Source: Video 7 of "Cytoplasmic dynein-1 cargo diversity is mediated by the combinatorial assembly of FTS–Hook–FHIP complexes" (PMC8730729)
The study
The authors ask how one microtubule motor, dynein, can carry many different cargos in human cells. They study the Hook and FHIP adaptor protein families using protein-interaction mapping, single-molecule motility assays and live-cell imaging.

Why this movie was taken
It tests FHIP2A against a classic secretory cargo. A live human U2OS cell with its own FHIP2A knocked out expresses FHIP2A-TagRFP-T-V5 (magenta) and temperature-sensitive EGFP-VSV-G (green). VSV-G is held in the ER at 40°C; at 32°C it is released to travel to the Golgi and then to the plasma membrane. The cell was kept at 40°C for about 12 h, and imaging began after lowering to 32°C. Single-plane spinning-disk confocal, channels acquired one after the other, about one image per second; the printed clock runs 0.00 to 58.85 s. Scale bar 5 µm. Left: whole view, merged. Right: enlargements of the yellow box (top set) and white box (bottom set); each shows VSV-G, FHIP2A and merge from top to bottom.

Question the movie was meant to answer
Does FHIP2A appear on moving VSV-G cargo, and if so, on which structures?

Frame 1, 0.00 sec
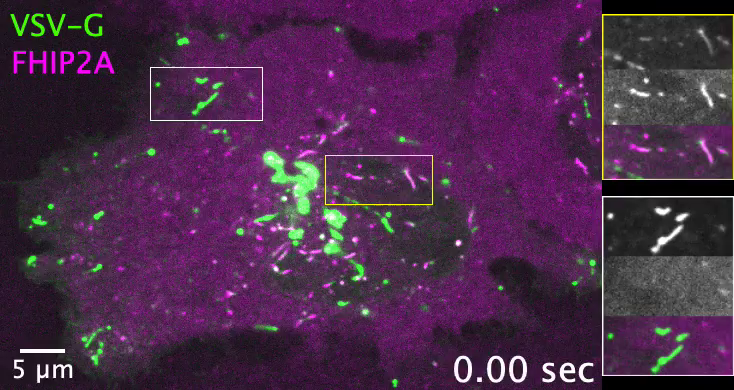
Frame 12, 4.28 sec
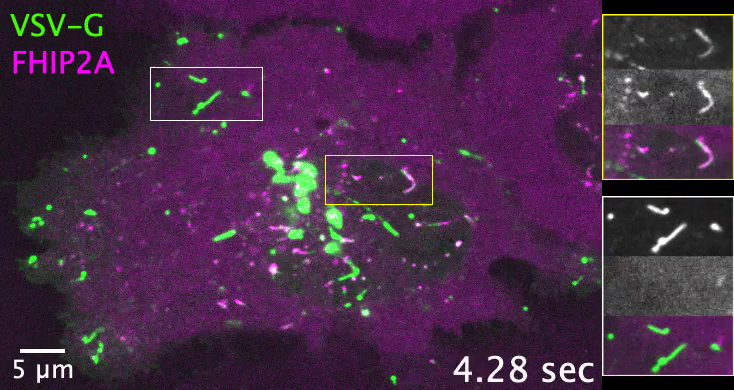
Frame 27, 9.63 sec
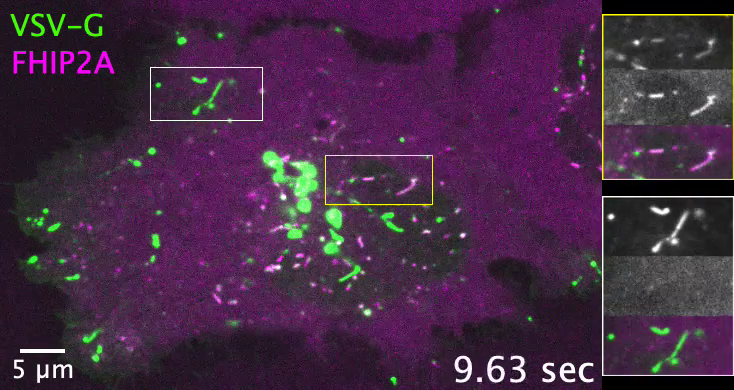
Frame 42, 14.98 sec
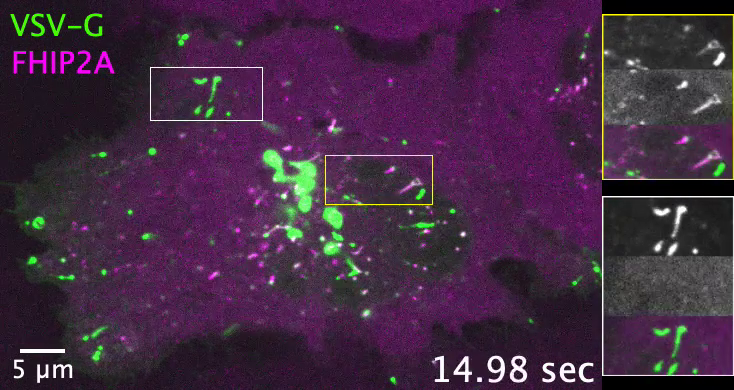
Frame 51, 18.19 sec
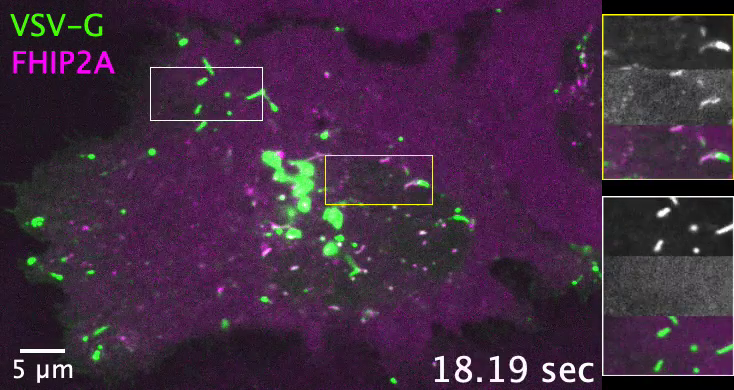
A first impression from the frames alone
A bright VSV-G carrier runs up to a stationary FHIP2A-positive spot and is no longer seen as a separate object. Seen: from 0 to about 5 s a bright VSV-G piece without visible FHIP2A shifts toward a pale spot carrying both proteins. At 6.4 s it touches the spot, at 8.6 s the spot is irregular with FHIP2A on it, and by 9.6 s only one compact double-positive spot remains. The notes do not describe this. Inference: this could be fusion of a VSV-G-rich carrier with an FHIP2A compartment. That would differ from the other encounters, which end in parting, and would mean bright and dim VSV-G membranes can exchange material. The carrier leaving focus or passing over the spot would look similar.

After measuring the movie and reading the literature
Secretory carrier meets stationary spot; merging not supported
In one event in one cell, bright secretory carriers reach a stationary adaptor-marked spot and fade from view, but the spot is no brighter afterwards and a small second object remains beside it, so lasting fusion is not supported, while a brief exchange cannot be tested.

What could not be tested comes first: this is one event in one cell, imaged in one plane, with no content-mixing probe and no marker for the spot. Where the carriers went is inferred.

The authors describe two forms of VSV-G traffic: FHIP2A-marked tubules, assigned to ER-to-Golgi transport, and very bright FHIP2A-free tubules, assigned to Golgi-to-surface transport. A bright carrier fusing with an FHIP2A-marked site would mix them.

Seen. Over the lower nuclear area a spot holding both proteins stays near (365,312). At least two bright VSV-G pieces without visible FHIP2A approach; they look joined at 2.1 s and are apart at 4.3 s, so apparent merging is already reversible here. One touches the spot at 6.4 s, and by 9.6 s no bright piece is left. The first reader saw this correctly, except that at 9.6 s the spot is not alone: a dim double-positive dot lies about 0.9 µm away and leaves upward at 11.8-13.9 s. The listed frames hold ten real images.

Measured. Allowing for clipping, spot VSV-G is 9.4-10.2k in three of the first four images (6.7k at 2.1 s), 12-13k just before contact, 13.0-15.4k during it, and 9.6-10.0k at 10.7-12.8 s. The carriers held roughly 13k or more, and adding 14k to the late spot reads as 22-25k, so retained fusion would have shown. The VSV-G/FHIP2A ratio, less sensitive to focus, averages 2.6 before and 2.7 after; it is noisy, and against the first three images alone it rises about 40%. The area loses about 11k and no bright object appears nearby. Lasting fusion is therefore strongly disfavoured.

The simplest account is an encounter followed by departure from the plane. The spot later doubles in apparent VSV-G in one frame while sharpening, though a reference spot is steady, so local vertical movement occurs. One count speaks against an easy version: in 382 slow bright object-frames, 9 vanishings were flagged and at most 3 looked real. Loss of a slow carrier is uncommon, so its timing at contact is some coincidence. I lowered the explanation to about 72% and left brief exchange at about 15%.

Brief exchange remains untested. The partner's VSV-G fades over about 4 s while FHIP2A persists, but FHIP2A there begins to rise before contact and the departing dot carries only 2-3k. Stationary intermediate-compartment clusters that emit small carriers are already described.

The paper does not describe the event; Figure 6 and its supplements 1 and 2 do not show it. No other movie of the paper carries VSV-G, so repetition cannot be tested.

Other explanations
1. FULL FUSION WITH RETENTION, about 4%. For: contact, then a bright object gone. Against: spot VSV-G unchanged at 10.7-12.8 s, ratio to FHIP2A not doubled, a second object still there at 9.6 s. It needs VSV-G, and not FHIP2A, to be dimmed just enough to hide a twofold gain.

2. TRANSIENT FUSION / KISS-AND-RUN, the VSV-G leaving afterwards, about 15%. For: spot 13.0-15.4k during contact; partner VSV-G fading over about 4 s; a double-positive dot leaving upward; vanishing of slow carriers elsewhere is uncommon. Against: the spot already read 12-13k before contact; the departing dot carries about 2-3k of at least 13k, so most VSV-G is unaccounted for under this reading as well.

3. FHIP2A GAINED BY THE CARRIER ON CONTACT, about 6%; can go with rival 2. For: FHIP2A at (361,306) is 94-96 at 3.2-4.3 s, 113 at 5.4 s, 164 at 6.4 s. Against: the same place read 106 at 0 s; the rise begins by 5.4 s, before contact; in the 6.4 and 7.5 s fits the FHIP2A centre is about 2 px from the VSV-G centre. Channels are sequential, so small offsets are weak evidence. A separate small FHIP2A carrier explains it; FHIP2A-rich pieces part from the spot again at 20-23 s.

4. DISPLAY ARTEFACT ALONE, about 3%. Clipping is real (12-23 pixels at 250 or above, 6.4-9.6 s) but cannot hide a 14k gain. Repeated frames are padding.

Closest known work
Nearest: PMC6182704 (opened in passages), review of the intermediate compartment. It describes GFP-ERGIC-53 in long-lived stationary clusters that take in ER-derived vesicles and emit anterograde carriers (citing Ben-Tekaya 2005), and another model in which dynamic tubules bud from and fuse with relatively stationary vacuoles. Same: a stationary spot with small carriers leaving. Differs: no FHIP2A; input is not post-Golgi-type cargo. Left as new: only a possible brief contact of VSV-G-rich, FHIP2A-poor cargo with an FHIP2A+ spot, one event, untested.

PMC8730729 (source, opened). Same: the two VSV-G classes. Differs: no encounters described.

PMC7390636 (opened in passages). Cargo, ts-VSV-G included, leaves stable ERES in carriers without COPII; Rab1 marks carriers. Same: cargo leaving a stable site. Differs: no arriving bright carrier.

PMC4976911 (opened in passages). Long-lived Rab1b/p115 puncta, and a Golgi-derived tubule that moved until it vanished. Differs: no VSV-G merge.

PMC11567898 (opened in passages). Cargo, VSV-G included, exits the Golgi in ARF1 compartments that mature into recycling endosomes; kiss-and-run mentioned as a proposal. Differs: no FHIP2A.

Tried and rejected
- Fixed-radius sums: the spot jumps to 18.3k at contact because the neighbour is inside the circle. Replaced by a half-plane fit treating 255 as clipped, with a synthetic-addition control.
- Two-Gaussian fit at 6.4 s: unstable under overlap (22.5k against 14.3k), not relied on.
- First vanishing-carrier list: 41 candidates, mostly fast movers; no rate quoted.
- Stricter list: 9 flags in 382 object-frames, at most 3 real by eye. It gives only weak support to out-of-plane loss, and its weight was lowered.
- FHIP2A totals: rise around contact but mix several puncta.
- Global focus or bleaching as the cause: rejected.
- Not possible here: z-stack, content mixing, raw unclipped data, a spot marker, other VSV-G cells.

